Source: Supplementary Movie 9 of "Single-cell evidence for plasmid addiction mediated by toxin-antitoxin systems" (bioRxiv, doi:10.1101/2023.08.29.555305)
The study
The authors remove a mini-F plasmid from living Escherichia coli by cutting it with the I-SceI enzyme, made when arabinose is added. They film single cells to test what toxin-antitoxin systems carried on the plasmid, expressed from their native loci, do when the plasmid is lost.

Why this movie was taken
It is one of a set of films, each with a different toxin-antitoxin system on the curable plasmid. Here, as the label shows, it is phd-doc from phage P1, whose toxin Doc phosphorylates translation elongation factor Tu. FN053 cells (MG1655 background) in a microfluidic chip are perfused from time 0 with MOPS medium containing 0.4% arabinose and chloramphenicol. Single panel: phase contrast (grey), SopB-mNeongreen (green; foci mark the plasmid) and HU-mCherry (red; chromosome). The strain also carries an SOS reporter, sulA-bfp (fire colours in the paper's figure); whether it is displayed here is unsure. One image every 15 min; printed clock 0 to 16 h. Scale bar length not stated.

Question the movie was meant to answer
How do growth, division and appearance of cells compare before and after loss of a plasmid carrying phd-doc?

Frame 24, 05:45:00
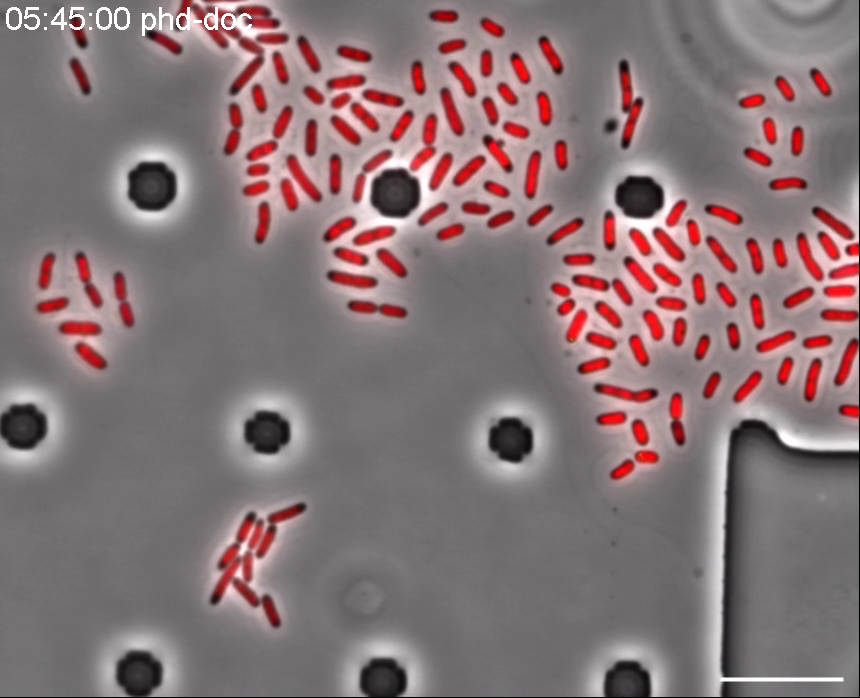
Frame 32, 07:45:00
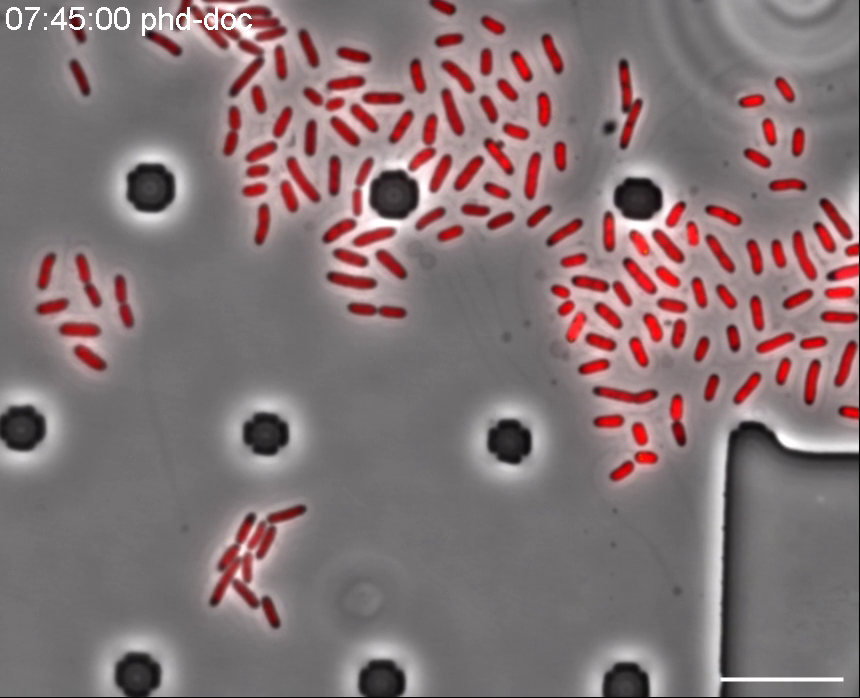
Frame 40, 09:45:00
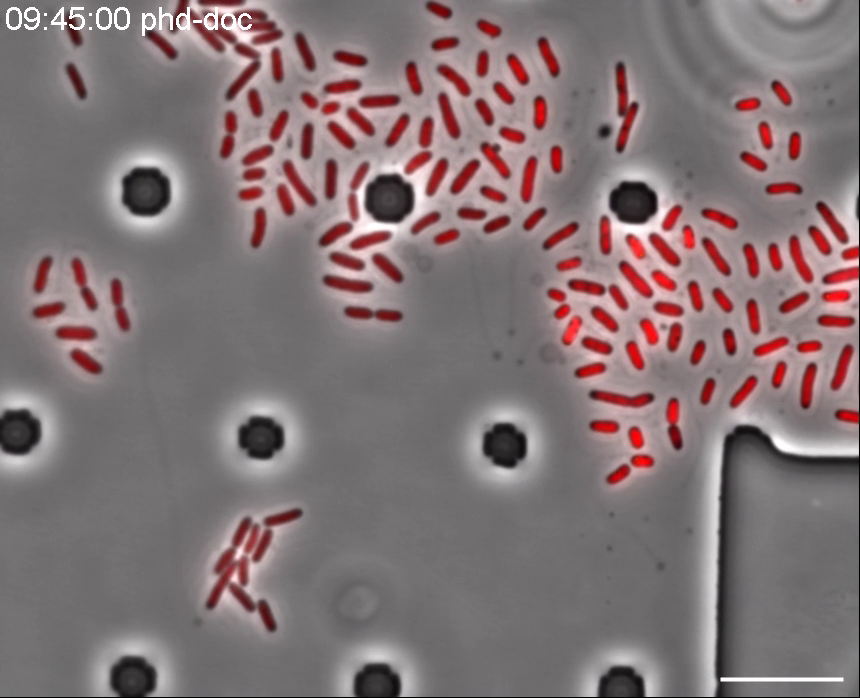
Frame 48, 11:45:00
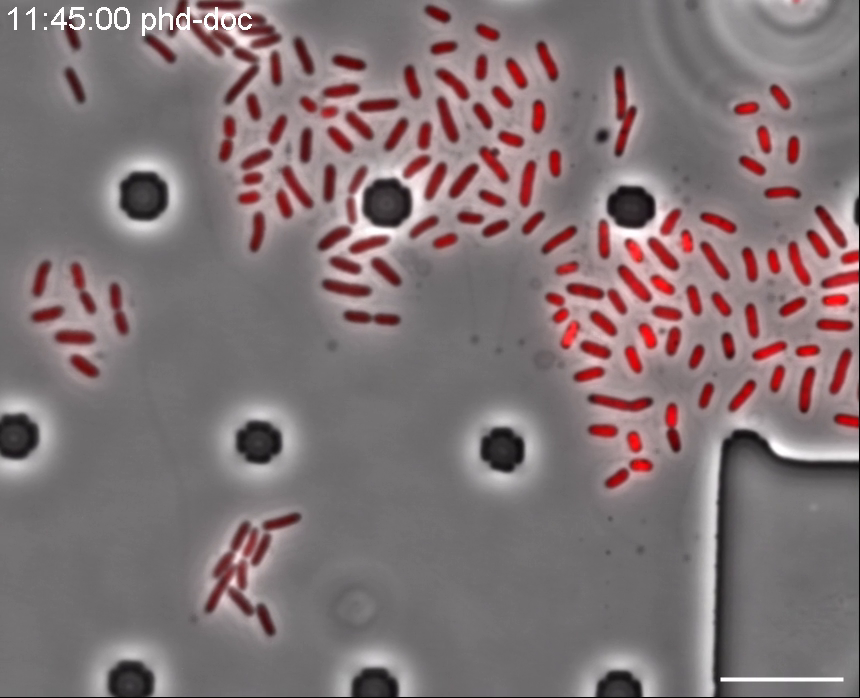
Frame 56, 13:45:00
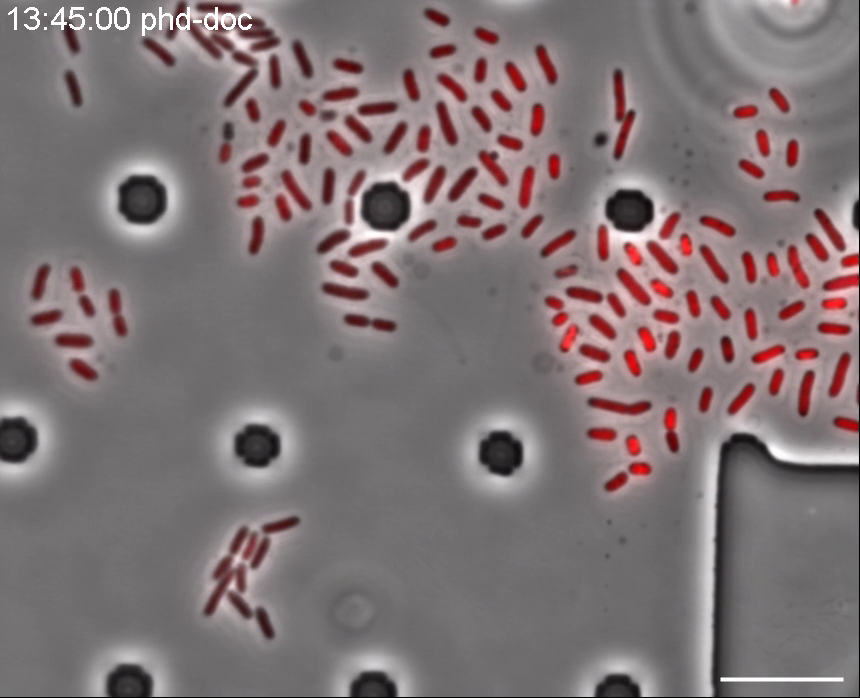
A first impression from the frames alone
Smooth spheres enlarge for hours next to cells that cannot grow. Frames: small grey round bodies become discs, one wider than a cell, and remain beside their cells until the end. Inference: swelling without detectable growth points to membrane being released from existing envelope, perhaps osmotically inflated blebs. The disc near the polar-spot cell changes contrast over time and seems greyer late on, so its contents may change; whether it holds a trace of HU-mCherry is not resolved. Similar bodies in the tacAT film make a shared consequence of blocked translation plausible.

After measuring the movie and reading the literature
Smooth round blebs beside toxin-stopped bacteria
In one film, a few smooth, pale, round bodies (four by eye among roughly 108 measurable cells at 8 h) appeared beside E. coli stopped by a plasmid-borne toxin, swelled mostly within about two hours, and then held or shrank; the source paper already reports and arrows such blebbing.

No membrane dye or toxin-free arrested control exists in these films, so what the bodies are made of, and why they form, is untested. What can be seen is narrower.

When a plasmid carrying phd-doc is cut and lost, the cells stop growing. The first reader noticed smooth grey spheres beside them. They are real but few: four by eye at 8 h, among 108 segmented cells. Three were measured, and all three enlarge. The disc by the polar-spot cell is already 19.7 px when first separate at frame 30, and about 24 px, twice a cell's width, at the end. One by the late-cured group goes from 16 to 19 px. Its neighbour grows from 8 to 19 px between frames 27 and 33, reaches 22 px, and falls to 13 px. Most swelling takes one to two hours, with slow growth for a few hours more in two of three. Two earlier fits gave conflicting courses and were replaced.

The first reader's other details fare less well. One of three discs shrinks, and an unmeasured fourth is no longer visible at frame 57. The small body seen from frame 19 remains beside the disc instead of clearly becoming it. Late greying is not robust, and HU-mCherry inside is not above surround.

Blebbing or vesicle release from dying cells fits best. The cell beside one disc paled an hour before the disc appeared, but no cell beside the second site did, so leakage and blebbing from intact cells both stand. Evidence against a simple account: one disc lies in open space, and two neighbouring discs shrank at the same frame while a distant one did not. Tracked cells shortened about 10% (n=114-117), but the vapBC film, with no discs seen, also lost 6-8% in area over a handful of cells, so shortening cannot be tied to blebs. An automated count near and far from cells failed.

Similar bodies appear in two of five other films opened, tacAT and higBA, and were not seen in the frames viewed of vapBC or hok-sok. The empty vector is too crowded late.

These are the same three systems the authors name. Their text reports blebbing-like protrusions with an unknown mechanism, Figure 5C arrows them, and the published version repeats it. Supplementary Figure 5 was not among the supplied files. Vesicles from both lysis and blebbing are known in phage-infected E. coli. Only the time courses remain new, from three discs in one film, so the score is low.

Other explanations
1. Lysis or leakage vesicle rather than a bleb from an intact cell (a split within the main class, roughly even). For: paling beside D1 (1 of 2 sites) and pale cells beside higBA discs. Against: no paling beside D2.
2. Flow-borne debris or vesicles shed elsewhere and caught here: about 15%. For: specks appear through cell-free areas and one disc lies away from cells. Against: swelling in place in 3 of 3 discs.
3. Depth or focus change making a fixed body look larger: about 5%. For: D2 and D2b change together at f50. Against: D1 and nearby cells look unchanged then, and D2b grows over six frames while D2 is steady by f34.
4. Out-of-focus chip defect: about 2%. Such rings exist from the start, but these discs are absent early.
5. Spheroplast: about 2%. No HU-mCherry and no dark phase.
6. Display artefact: about 1%. Persists over dozens of frames and in three films.

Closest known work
- Nearest: PMC10899753 (opened in passages), the published source paper: same effect, same three systems, same arrows, mechanism left open. Left as new: only diameter curves for 3 discs, one collapse, paling at 1 of 2 sites, and about 10% cell shortening.
- PMC8289217 (opened in passages): phage-infected MG1655 makes vesicles by explosive lysis and by blebbing of unlysed cells, shown with membrane dye. Same two routes; phage cause and minute timescale differ.
- PMC12448975 (opened in passages): fewer Lpp crosslinks, more vesicles; small filtered vesicles, no toxin.
- PMC4834629, PMC8386018 (search results only): lysis vesicles in Pseudomonas; vesicles at plasmolysed poles of E. coli mutants.
Search for large blebs under chloramphenicol found nothing matching, which is not proof of absence.

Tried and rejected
Edge-score fit locked onto cell halos before f30. Disc-plus-ring fit flipped between two diameters for D1 and D2; my first draft wrongly read D1 as about 24 px throughout f34-39. Both were replaced by one fixed form. Automated near/far counting: a check printed nothing; a check gave 12 near and 4 far at f5, before any disc exists, and 57 near and 3 far at f33. It recovered D1, D2 and the x668 disc but mostly hit gaps between cells, so it cannot support enrichment near cells. Against specificity of shortening: vapBC, with no discs seen, also lost area (x0.92-0.94, length x0.96-0.98, n=5-9), and thresholding is sensitive to paling. Against a focus-free reading: D2 dips at f26 and f50-51. Chloramphenicol alone cannot be tested: all strains carry resistance and are in it.

